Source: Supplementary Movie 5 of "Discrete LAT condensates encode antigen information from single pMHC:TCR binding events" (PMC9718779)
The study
The authors place living primary mouse T cells on a glass-supported lipid bilayer that stands in for an antigen-presenting cell, and image single antigen (peptide-MHC, pMHC) molecules together with the T cell signalling protein LAT at the contact.

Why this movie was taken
It gives the whole-cell view, alongside a zoomed-in movie of one site. A CD4+ T cell with the AND T cell receptor (TCR) expresses LAT-eGFP (green). The bilayer carries the agonist MCC pMHC labelled with Atto647 (red); the adhesion protein ICAM-1 is used in these bilayers. TIRF imaging shows only the cell surface touching the bilayer. The 500 ms red exposure favours slow, TCR-bound pMHC as spots; free pMHC moves too fast and blurs into background. Red and green circles are drawn on some frames; they are probably tracked red and green spots, but this is not stated. Single panel, 186 frames about 2 s apart, printed clock 1.6 to 374.0 s. Scale bar 4 µm. 37 °C. The pMHC density for this movie is not given.

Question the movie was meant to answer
How does LAT at the membrane behave over time across the cell, relative to the positions of bound pMHC?

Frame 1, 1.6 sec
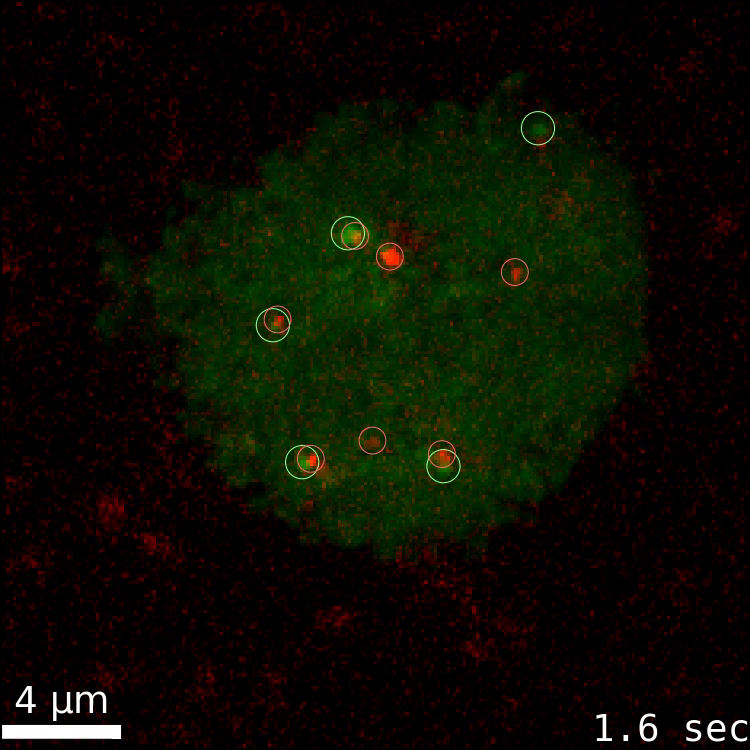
The T cell is pressed against an artificial antigen-presenting surface, where ICAM-1 holds it through the integrin LFA-1 and its TCRs test MCC pMHC. From other work, a TCR that stays bound long enough has its ITAMs phosphorylated by Lck and recruits ZAP-70, which phosphorylates LAT, a transmembrane scaffold. Grb2, SOS, Gads, SLP-76 and PLCγ1 then crosslink LAT into condensates that drive calcium and Ras signalling. The experiment asks whether, when and where LAT gathers around individual binding events. LAT-eGFP reports LAT density, not its phosphorylation.

The cell is already well spread, about 15 µm across with a ruffled margin, so adhesion came before the recording. Most LAT is still dispersed through the contact membrane, yet local signalling has probably begun: four of the seven marked pMHC spots have a marked LAT spot within a few hundred nanometres. The small offsets could be real, or reflect movement or misalignment between channels. Three pMHC spots, including the brightest, lack a marked LAT partner, and one faint LAT spot near the cell edge has no marked pMHC. Binding and LAT clustering are thus not matched one to one at this instant; a single frame cannot say whether those partners are yet to form, already gone or never form.

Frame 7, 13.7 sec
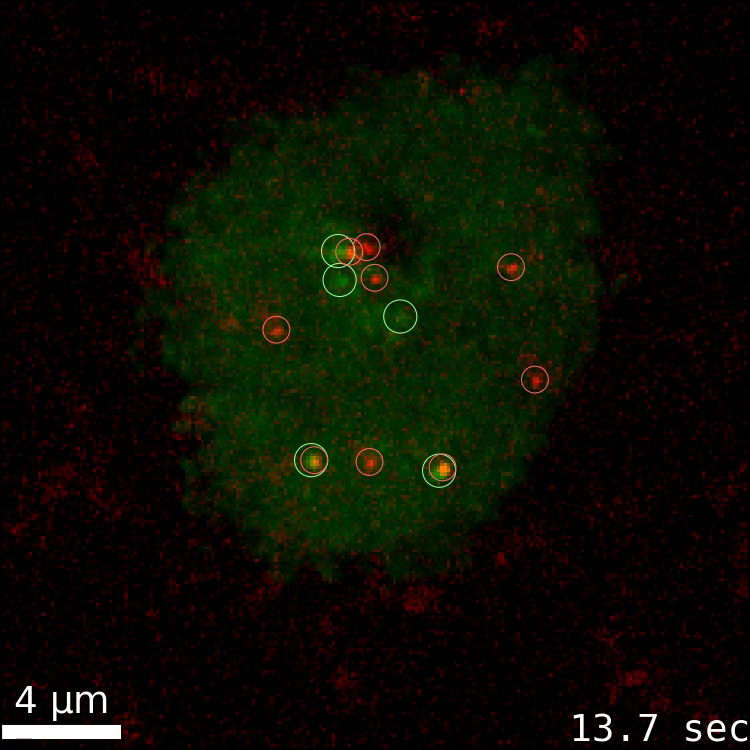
Individual sites in the same cell now behave differently, so a bound pMHC alone does not fix whether LAT is clustered beside it. The two pMHC nearest the lower margin keep LAT spots throughout, suggesting scaffold assembly sustained for about 12 s. The pMHC nearer the left margin outlasts its partner: its marked LAT spot is gone by 7.6 s while the pMHC stays, so LAT probably dispersed, perhaps through dephosphorylation, although a faint cluster could have dropped below detection. The pMHC at right-centre stays without a marked LAT spot. The brightest earlier spot resolves into two pMHC that end about 1 µm apart, so it was probably more than one bound complex.

The cell remodels its contact, withdrawing its right margin by over 1 µm and advancing its upper edge, while most bound pMHC shift much less. A LAT-poor patch opens beside the upper pMHC group, probably where the membrane lifts off the bilayer, though LAT exclusion is possible.

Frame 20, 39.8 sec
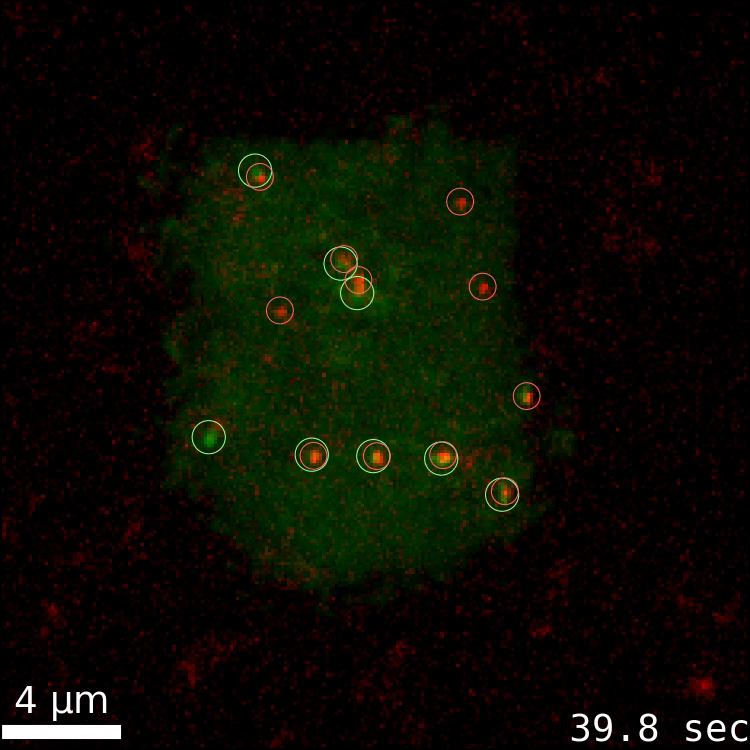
Four binding sites now gain LAT only after their pMHC has been held for some time, answering the earlier question: some unpartnered pMHC were simply not yet followed by LAT. LAT is first marked about 8 s after pMHC at the upper-left site, about 16 s near the lower-right margin, about 32 s in the central group that includes the brightest early pMHC, and about 36–38 s between the two long-lived lower sites. This spread suggests several slow, chance steps, probably TCR and LAT phosphorylation followed by crosslinking into a condensate.

Binding time is not sufficient, however: the left and right-centre pMHC persist throughout without marked LAT. A LAT cluster near the lower-left edge forms by 20 s and is still there 20 s later without marked pMHC; its ligand may have left or bleached, or it may be a vesicle.

The cell withdraws its upper and right margins by about 2 µm, and the right-centre pMHC moves inward by about 1 µm, probably dragged by actin flow. The LAT-poor patch fills, favouring transient membrane lift-off.

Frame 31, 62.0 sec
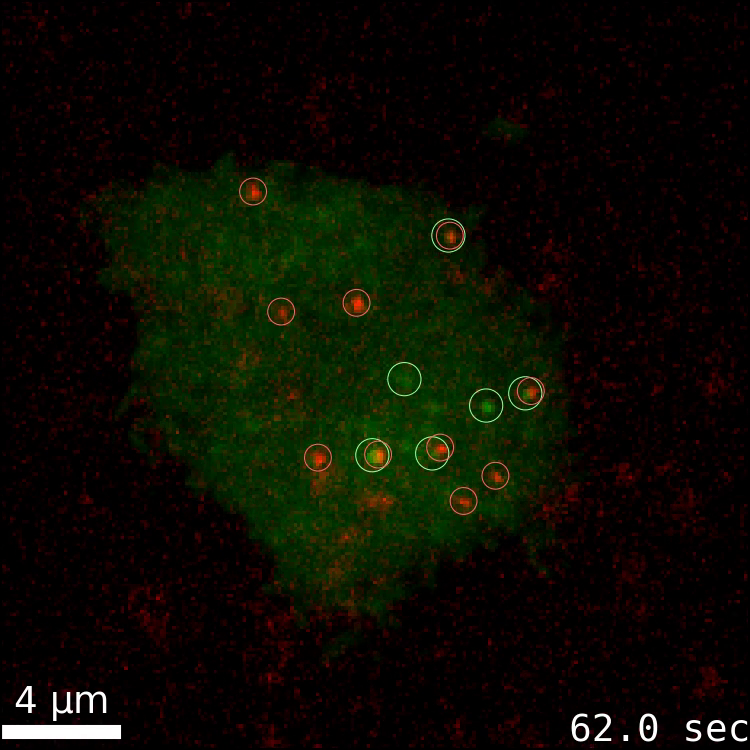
LAT clusters are now ending while their antigen is still held, so in this cell losing a cluster does not require losing the pMHC. The leftmost lower site has no marked LAT by 54 s after a brief gap, the lower-right by 58 s and the upper-left by 62 s, yet pMHC stays at each. Dephosphorylation or loss of crosslinkers probably dissolves the condensates, though dim clusters could escape detection. The central group shows both orders: its upper pMHC vanishes in one step at 44 s while faint LAT lingers there to about 48 s, whereas the remaining bright pMHC beside it loses marked LAT by 46 s and persists. Other sites sustain LAT: the middle lower one throughout, and the right-margin one from 42 s, about 28 s after its pMHC was first marked. The upper-right pMHC gains LAT only at 62 s, still unconfirmed.

A LAT cluster just inside the right-margin site lasts at least 18 s without marked pMHC.

The cell withdraws its upper-right corner and extends its upper-left margin. The right-centre pMHC vanishes by 50 s as the retreating edge reaches it, never having gained marked LAT; retraction may have broken the bond, but bleaching is possible.

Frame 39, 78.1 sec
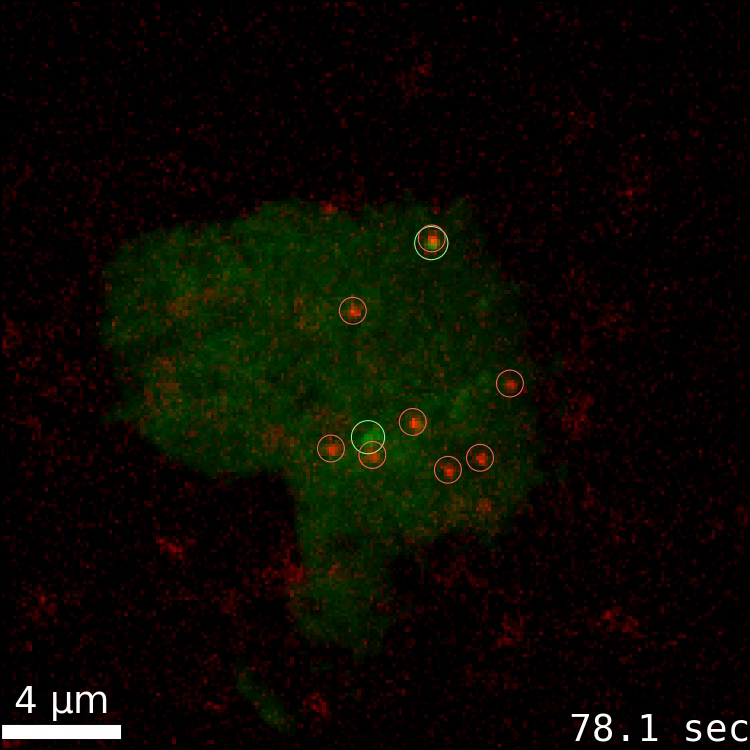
The T cell is pulling its bound antigen inward as it withdraws most of its margin. Three lower-right pMHC shift about 1 µm toward the middle, and the leftmost lower one moves about 0.5 µm the other way to meet them. This convergence suggests that actin retrograde flow is dragging the TCR-pMHC complexes.

LAT persistence still varies from site to site. The upper-right pMHC keeps its LAT cluster to the end, confirming that delayed assembly, whereas the right-margin site has no marked LAT from 72 s. At the middle lower site the pMHC dims at 72 s and is gone from that position by 74 s, while its LAT stays as a broader cluster; a pMHC marked about 1 µm away at 74 s then approaches to within about 0.6 µm. The original ligand was probably lost and a new one bound nearby, although a jump of the same complex is possible. The lone LAT cluster inside the right margin, followed for over 30 s, is unmarked only at 78 s and faint LAT enrichment remains there.

The upper-left pMHC disappears as the edge retreats past it. The lower-left margin collapses while a narrow lobe extends below; the separate patch beyond it is probably connected by membrane outside the TIRF field.

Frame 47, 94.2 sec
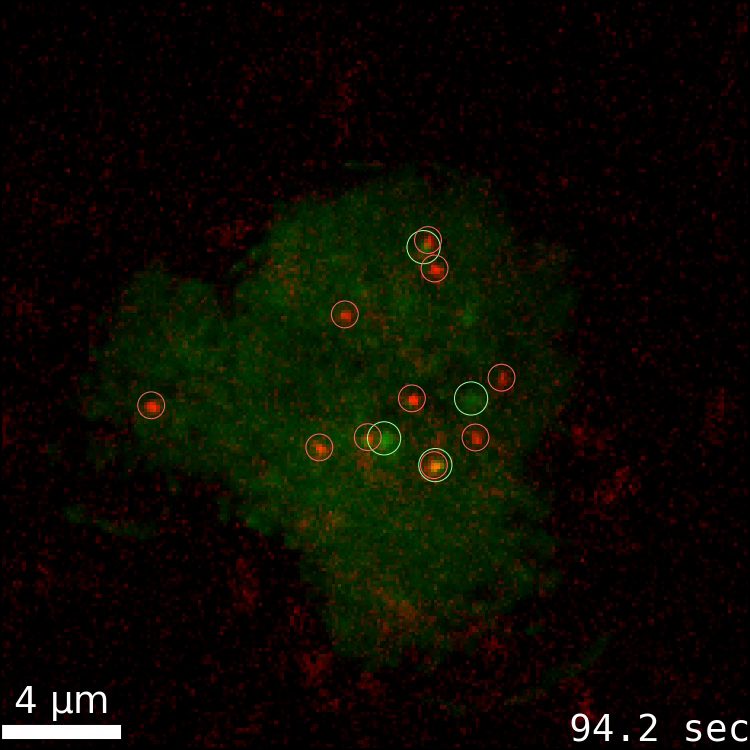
The T cell now switches from withdrawing to spreading, while its bound antigen keeps drifting. The lower lobe widens, the right margin advances by about 1–1.5 µm, and the left margin retracts by 84 s and then reattaches through separate patches. Most right and lower pMHC nevertheless shift 0.3–0.8 µm inward or upward, consistent with retrograde actin flow beneath a protruding edge.

LAT assembly starts late at another held ligand: the lower-right pMHC gains a cluster between 86 and 88 s, about 28 s after it was first marked, and keeps it. The pMHC near the middle lower cluster meets it by 84 s. By 88 s two clusters lie there; at 94 s only the one about 0.6 µm away remains marked, so the scaffold may have split, or a second formed nearby.

The lone cluster inside the right margin is marked again from 80 s at the same place, so it had not dissolved; it is now about 50 s old and over 1 µm from any marked pMHC. A second upper-right pMHC, present from 86 s, has no marked LAT of its own; one in the left lobe, seen only at 94 s, may be fresh binding.

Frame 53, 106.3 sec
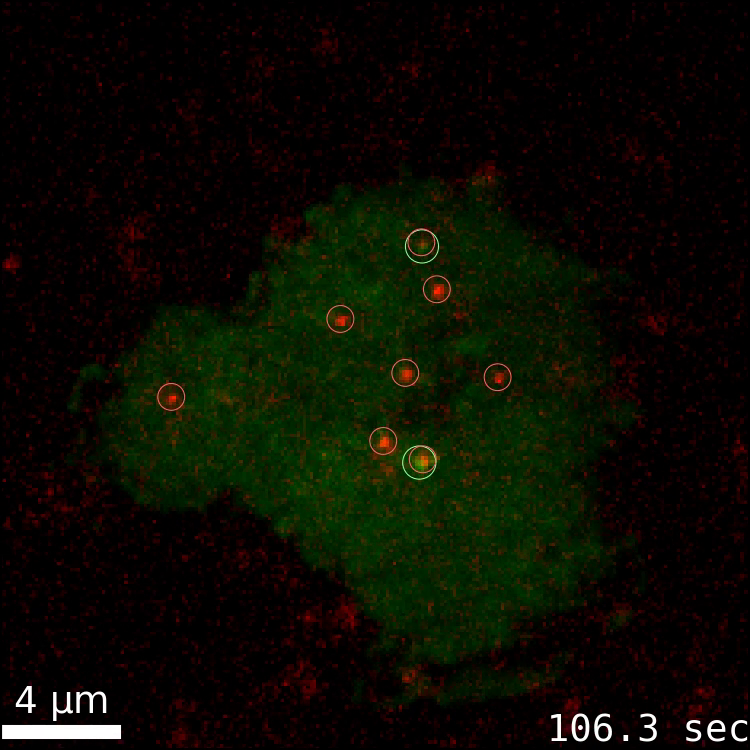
The T cell keeps spreading while the antigen it holds moves inward, and LAT remains clustered at only a few sites. The lower-right margin advances by about 1.5–2 µm and the left lobe broadens downward. The second upper-right pMHC and the left-lobe pMHC each move about 0.7 µm inward, again consistent with retrograde actin flow. The left-lobe ligand is now followed for 12 s, so its binding was sustained, but it gains no marked LAT.

The middle lower pMHC has LAT beside it again from 96 to 104 s, so the previous offset was brief and may reflect alternating detection of two nearby clusters. Its mark disappears at 106 s although the pMHC is bright, which needs confirmation. LAT persists at the lower-right ligand for about 18 s and at the upper-right site even as its pMHC dims.

Two early ligands are lost. The right-hand lower pMHC ends by 102 s without regaining the LAT it lost by 58 s, and the leftmost lower pMHC, held since the start of the movie, dims at 104 s and is gone by 106 s; release or bleaching could explain either. LAT-poor patches open near the centre, probably through membrane lift-off.

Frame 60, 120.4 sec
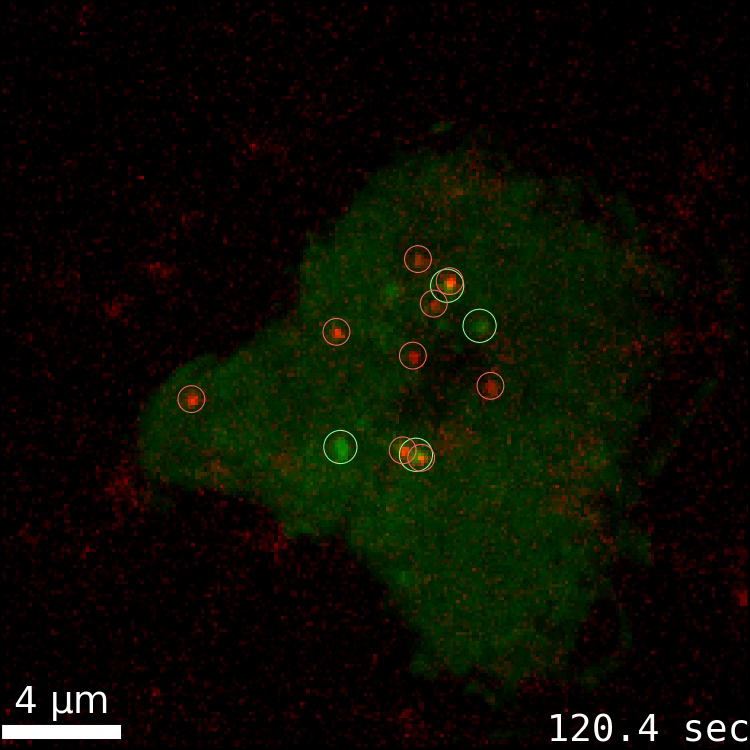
The T cell starts new LAT assemblies beside held antigen and where antigen has just vanished. The second upper-right pMHC gains LAT at 110 s, about 24 s after it was first marked, and keeps it; its neighbour loses marked LAT by 108 s, though its dim pMHC stays. Each site thus follows its own timing. The lower-right ligand has sustained LAT for over 30 s, while the left-lobe pMHC, held for 26 s, still has none.

Near the base of the left lobe, a LAT cluster appears at 110 s and brightens over 10 s. No marked pMHC lies within about 2 µm, but it forms within about 0.2 µm of where the leftmost lower pMHC vanished at 106 s after more than 100 s of binding. The TCR there probably triggered this condensate, either still holding a bleached ligand or just after release; a docked vesicle is less likely at so exact a position. A fainter lone cluster lasts from 116 s at upper right.

LAT returns to the middle lower pMHC at 108 s only. That pMHC then closes to 0.7 µm from the lower-right one. The left lobe retracts as the right margin advances, shifting the contact sideways.

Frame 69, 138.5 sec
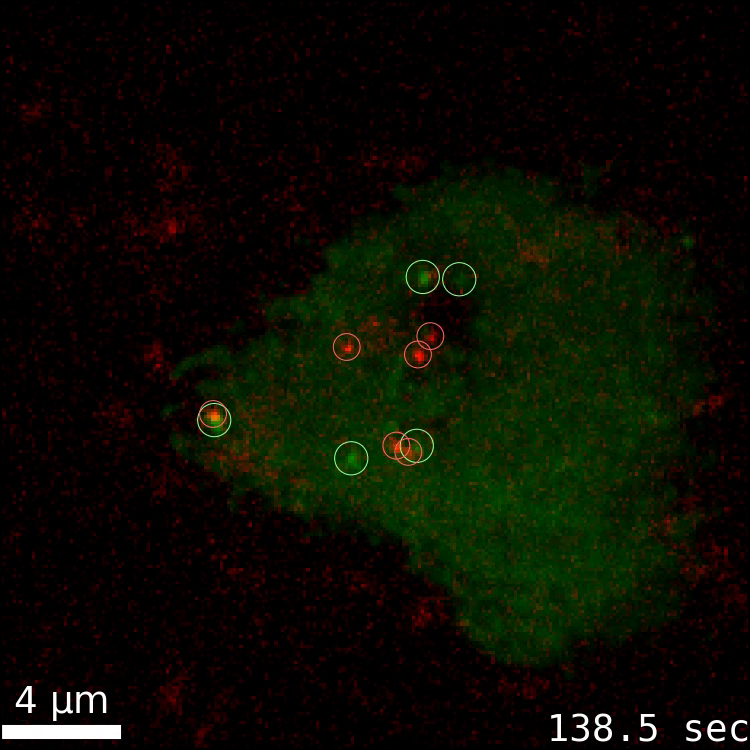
The T cell now assembles LAT at its slowest site yet and rebuilds it at one that had lost it. The left-lobe pMHC, followed since 94 s without a marked partner, gains LAT by 138 s, a delay of about 40 s. LAT signal there rises from about 130–134 s, after the retreating edge reaches it, so pulling may have promoted assembly, but gathered or folded membrane at the tip could also add LAT-eGFP signal.

The uppermost pMHC, which lost its marked LAT by 108 s, regains it by 130 s, after more than 20 s at background. The same held ligand can thus support a second round of condensation. Its own mark is missing at 138 s while LAT stays; a dim signal remains, so loss is unconfirmed. The second upper-right pMHC does disappear by 134 s, and only a faint LAT mark lies nearby at 138 s. The lobe-base cluster, now about 28 s old, is dimmer.

The lower-right site has held LAT for about 50 s, though now fading and slightly offset. A long-held pMHC on the right side ends by 134 s. The cell retracts its left lobe and advances its right margin by about 1.5 µm.

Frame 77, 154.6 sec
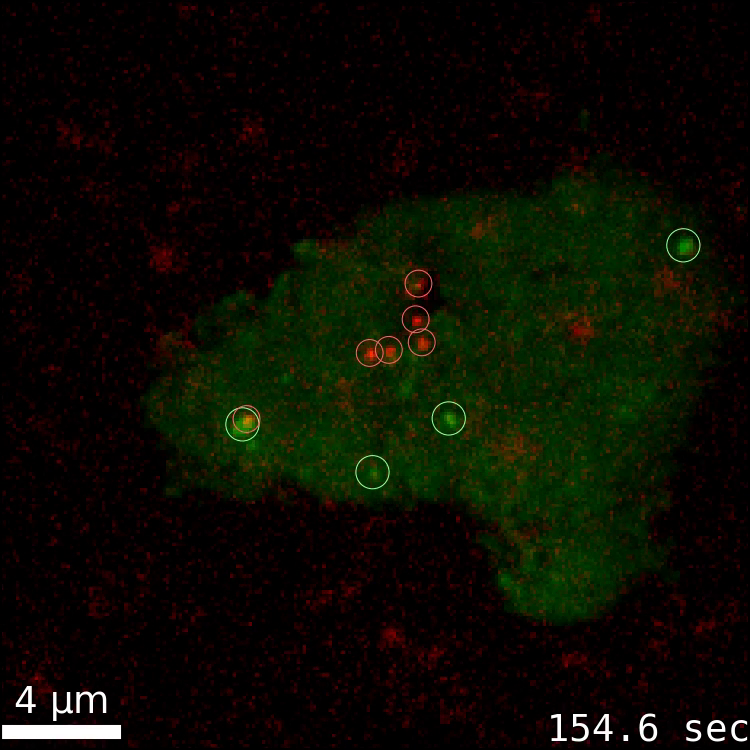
The T cell loses its antigen at the long-lived lower sites, and there LAT disperses first. The lower-right cluster has no marked LAT by 144 s, after about 55 s; the adjoining pMHC merge into one mark, which persists to 148 s and is gone by 152 s. Phosphatases may have dissolved the scaffold before the ligand left or bleached.

The left-lobe site moves about 1 µm inward with its LAT while the margin spreads outward past it. LAT enrichment that survives re-spreading weakens the membrane-fold explanation, and the motion fits retrograde flow. The lone lobe-base cluster, now about 44 s old, also drifts rightward by nearly 1 µm.

The uppermost pMHC is marked again from 140 s, so its ligand had probably not left; its LAT mark is intermittent. New lone LAT clusters last about 8–10 s, near the centre and at the upper-right margin. Meanwhile a second pMHC, marked by 146 s, sits beside the left-central one, and neither gains marked LAT. The lower lobe withdraws by over 1 µm.

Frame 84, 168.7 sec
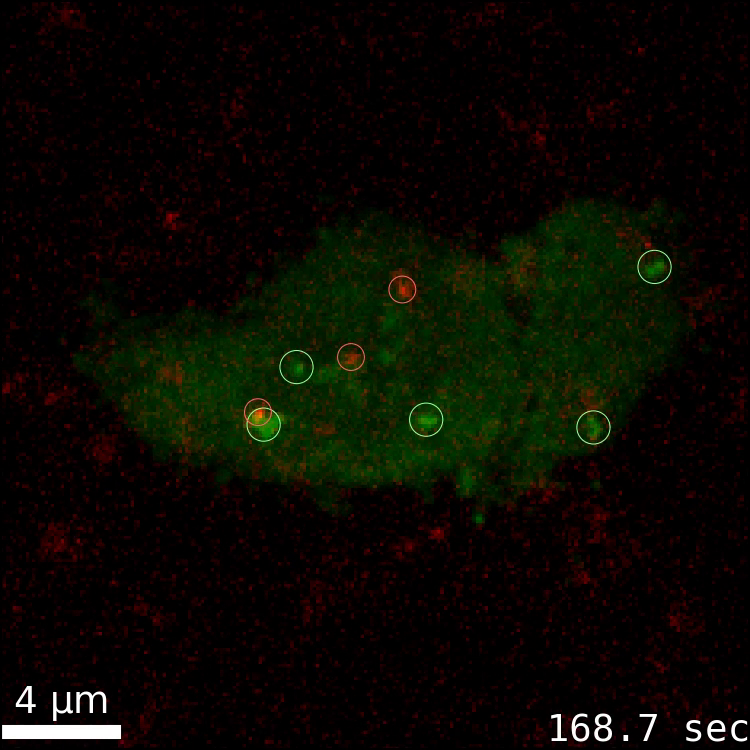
The T cell pulls in its lower lobe and spreads leftward, while most of its marked LAT clusters now sit away from detectable antigen. The lobe retracts about 4 µm in 14 s, probably through myosin contraction and loss of LFA-1 adhesion. It leaves a small LAT-bearing remnant, perhaps a retraction fibre. A LAT-poor cleft opens by 162 s and partly refills, favouring brief membrane lift-off. A bright pMHC spot beside the retreating lobe persists for at least 4 s just outside the visible contact, possibly held by a membrane tether.

The central and upper-right LAT clusters persist, now beyond 20 s, and two more clusters near the left-central pMHC and right margin last at least 12 s. The lobe-base cluster ends by 162 s, after roughly 50 s. Its long life is compatible with a self-sustaining condensate, though bleached ligand or vesicles remain possible.

Upper-central antigen marks fall from five to two, without LAT gain. The left-lobe LAT cluster persists past 30 s and enlarges, but its centre now lies about 0.4 µm from pMHC, suggesting partial separation.

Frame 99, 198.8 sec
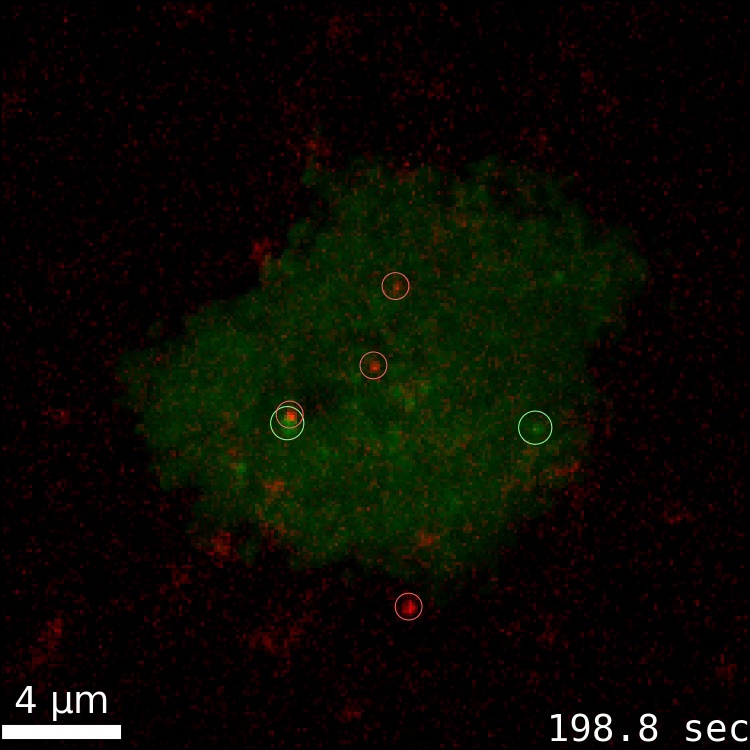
The T cell now loses most of its LAT clusters while keeping its antigen. The left-central cluster ends by 183 s, the upper-right by 195 s and the central one by 199 s after about 50 s, along with a neighbour that had closed from 1.3 to 0.7 µm. Scaffold disassembly is likely, though GFP bleaching could push dim clusters below detection. The left-lobe site keeps LAT beyond 60 s and moves about 1 µm inward with its pMHC; their offset shrinks, so separation did not progress, though LAT dims. The lone right-margin cluster moves inward about 2 µm, so apparently unpartnered LAT can also move, perhaps with actin flow. The other two pMHC inside the contact stay without sustained LAT.

The cell becomes compact, withdrawing its sides and advancing its lower margin by over 2 µm. The bright pMHC spot outside the contact is still there after more than 35 s. It wanders by up to about 1 µm between frames, far more than the ligands under the cell, so it is probably a slow bilayer aggregate rather than a TCR-bound or tethered pMHC.

